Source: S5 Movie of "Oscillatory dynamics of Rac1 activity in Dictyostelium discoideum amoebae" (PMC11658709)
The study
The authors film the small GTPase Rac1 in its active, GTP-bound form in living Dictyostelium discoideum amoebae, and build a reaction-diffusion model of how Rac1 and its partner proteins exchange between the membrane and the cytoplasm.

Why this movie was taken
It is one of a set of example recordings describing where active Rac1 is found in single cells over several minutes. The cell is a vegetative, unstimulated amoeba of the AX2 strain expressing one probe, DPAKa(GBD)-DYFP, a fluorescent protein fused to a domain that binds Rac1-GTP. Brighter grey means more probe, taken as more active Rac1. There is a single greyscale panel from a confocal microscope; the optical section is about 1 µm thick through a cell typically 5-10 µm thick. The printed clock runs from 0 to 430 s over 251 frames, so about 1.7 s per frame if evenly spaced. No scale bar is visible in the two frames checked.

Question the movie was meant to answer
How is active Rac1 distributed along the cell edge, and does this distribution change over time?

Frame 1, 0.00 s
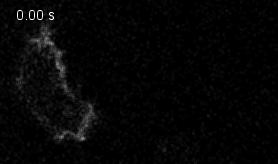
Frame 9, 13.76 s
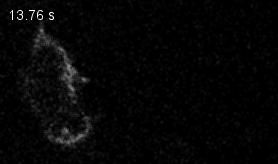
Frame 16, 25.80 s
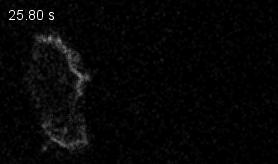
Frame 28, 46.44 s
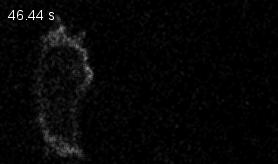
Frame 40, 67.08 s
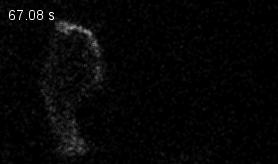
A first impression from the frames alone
Leading side lasts minutes while the Rac1-GTP domains within it last seconds to tens of seconds. Seen: patches, crescents and lobes repeatedly form and vanish, but most reappear on the same side, and the cell keeps moving that way. The near balance at about 115-134 s and the opposing domain at about 181-240 s do not reverse travel. Inference: a slower variable, such as rear myosin, adhesion, Ras/PI3K state or membrane tension, may bias where Rac1 can be reactivated. A fast Rac1 reaction-diffusion cycle alone need not supply this memory.

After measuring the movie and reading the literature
Stable Rac1 front built from short-lived patches
In this one crawling amoeba the front rich in active Rac1 stays on the same side for seven minutes while finer bright detail turns over in roughly ten to twenty seconds, and one minute-long rear patch does not reverse travel; the source paper already states the stable front with faster fluctuations.

The decisive tests of a hidden slow variable (imaging myosin, adhesion or Ras, removing myosin II or PI3K, many cells) cannot be run on these files. What follows is one cell and one opposing-domain event.

An unstimulated Dictyostelium cell crawls right for 430 s with active Rac1 mostly on its leading side. The edge signal points right in 94% of frames and velocity always has a rightward component. The front-rear part of the pattern decays over about 120 s, local pattern in about 9 s. A contour-free measure gives the same stable direction; it is also present in 1 of 1 other stationary monopole opened (S9) and lost within 60 s in 3 of 3 rotating or oscillating cells. The contrast of two times was not reproduced in S9, whose contour kymograph gave 14 s for the front-rear mode.

The reader's account needs three corrections. There is no near balance at 115-134 s; the right side stays 1.23 times brighter. The opposing patch at 181-240 s is real and strong enough to scramble the overall signal direction for about a minute (coherence 0.29, against about 0.9 before and after). Yet the front edge keeps advancing at 0.60 px/s and the rear edge also moves forward. The patch ends as a fading tail knob. Lastly, the front never disappears: at a low threshold one connected domain spans 370 s, and only its brighter sub-patches are brief. No memory across a gap in Rac1 activity is therefore required.

The mechanism remains open. The authors' deterministic model holds a stationary front (Fig 6C). In my noisy re-run of their equations weak noise left it in place and stronger noise broke it into wandering patches. That favours some extra stabiliser, but the noise was arbitrary and the model lacks shape and motion, so it does not decide.

The paper already states the main point: the domain keeps its position for several minutes while profiles inside fluctuate faster, with this cell in Fig 1C,F. The wider idea, fast protrusion events under a roughly two-minute polarity memory, was measured for Dictyostelium pseudopods, though rear suppression was absent in vegetative cells. Occasional rear active Rac in wild-type cells is also reported.

Verdict: a real description, already in print for this cell. What is left is the measured times and one unmentioned rear patch that did not turn the cell; its cause is untested.

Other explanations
1. A separate slow variable (rear myosin, adhesion, Ras/PI3K, tension) biases where Rac1 is reactivated. The tests it needs (imaging such a variable; myosin II or PI3K loss; many cells) cannot be run on these files.
For: known cGMP/myosin memory of about 2 min in Dictyostelium; front advance continues while the overall Rac1 direction is lost; in my re-run of the paper's equations noise broke the polar state: coherence 0.95-0.99 at noise 0.05, 0.38-0.82 at 0.1, 0.15-0.67 at 0.2-0.4.
Against: no such variable is imaged; the front never vanishes, so no memory across a gap is needed; vegetative cells are reported to lack rear suppression of pseudopods; my noise is arbitrary, imaging noise inflates the movie's fluctuation ratio of 0.66, and simulated domains often split. 
Likelihood about 0.35, compatible with the best explanation.
2. The Rac1-GAP-DGAP1 cycle alone holds the front.
For: deterministic model monopole (Fig 6C; Fig 4C), kept under weak noise.
Against: lost under stronger noise; no shape or motion in the model; authors found polarised Rac1 in cells lacking DGAP1. 
Likelihood about 0.3.
3. Statistical: coarse modes decorrelate more slowly than fine ones.
For: mode 1 is also slower than local pattern in the other movies.
Against: direction is lost within 60 s in 3 of 3 rotating or oscillating cells. 
Part of the ratio about 0.6; all of it about 0.05.
4. Focus, segmentation or folding: may add to patch turnover, cannot make the stable side. About 0.05 for the whole finding.

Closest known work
PMC11658709 (opened; source): same cell; states minutes-long position with shorter fluctuations; models stationary monopoles. Left as new: the measured times and the unmentioned rear patch.
PMC7877599 (opened, van Haastert 2021), nearest outside paper: Dictyostelium short memory (about 20 s, SCAR/WAVE) and long memory (about 2 min, cGMP/rear myosin) supporting persistent movement, with mutants including myoII-null. Same idea; differs in measuring pseudopods, not Rac1-GTP, and finds rear suppression absent in vegetative cells.
PMC6926487 (opened, Amato 2019): active Rac confined to the front; wild-type cells occasionally show it at the rear, mostly when pseudopods are swept back. Same kind of rear event; differs in probe (PakB CRIB) and WASP focus.
PMC4758609 (opened, Hoeller 2016): cortical actin oscillators and stable actin poles with measured lifetimes; actin, not Rac1.
PMC3701696 and PMC7465517 (search summaries only): separate motility and polarity modules; pseudopod memory.

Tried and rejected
Bleaching, frozen frames and saturation. Near balance at 115-134 s (not seen). Whole-front loss and return (not seen). My own first idea that tail retraction explained forward travel at 181-240 s: rejected, since the front edge advanced at 0.60 px/s and the rear jump came at 240-260 s. The cell being fastest at 181-240 s: not kept, since finer windows give 0.83 px/s at 240-260 s. Signal-velocity coupling: horizontal correlation negative at every lag (-0.08 to -0.37), vertical 0.43-0.45 near zero lag. S9 contour kymograph: judged unreliable and replaced for direction only by the centroid vector. Simulation with site-wise molecular noise: too rough. The 'rotation' control gave a standing oscillation from its symmetric start, so it shows only that the code does not force stationarity. One script failed; a check produced nothing.

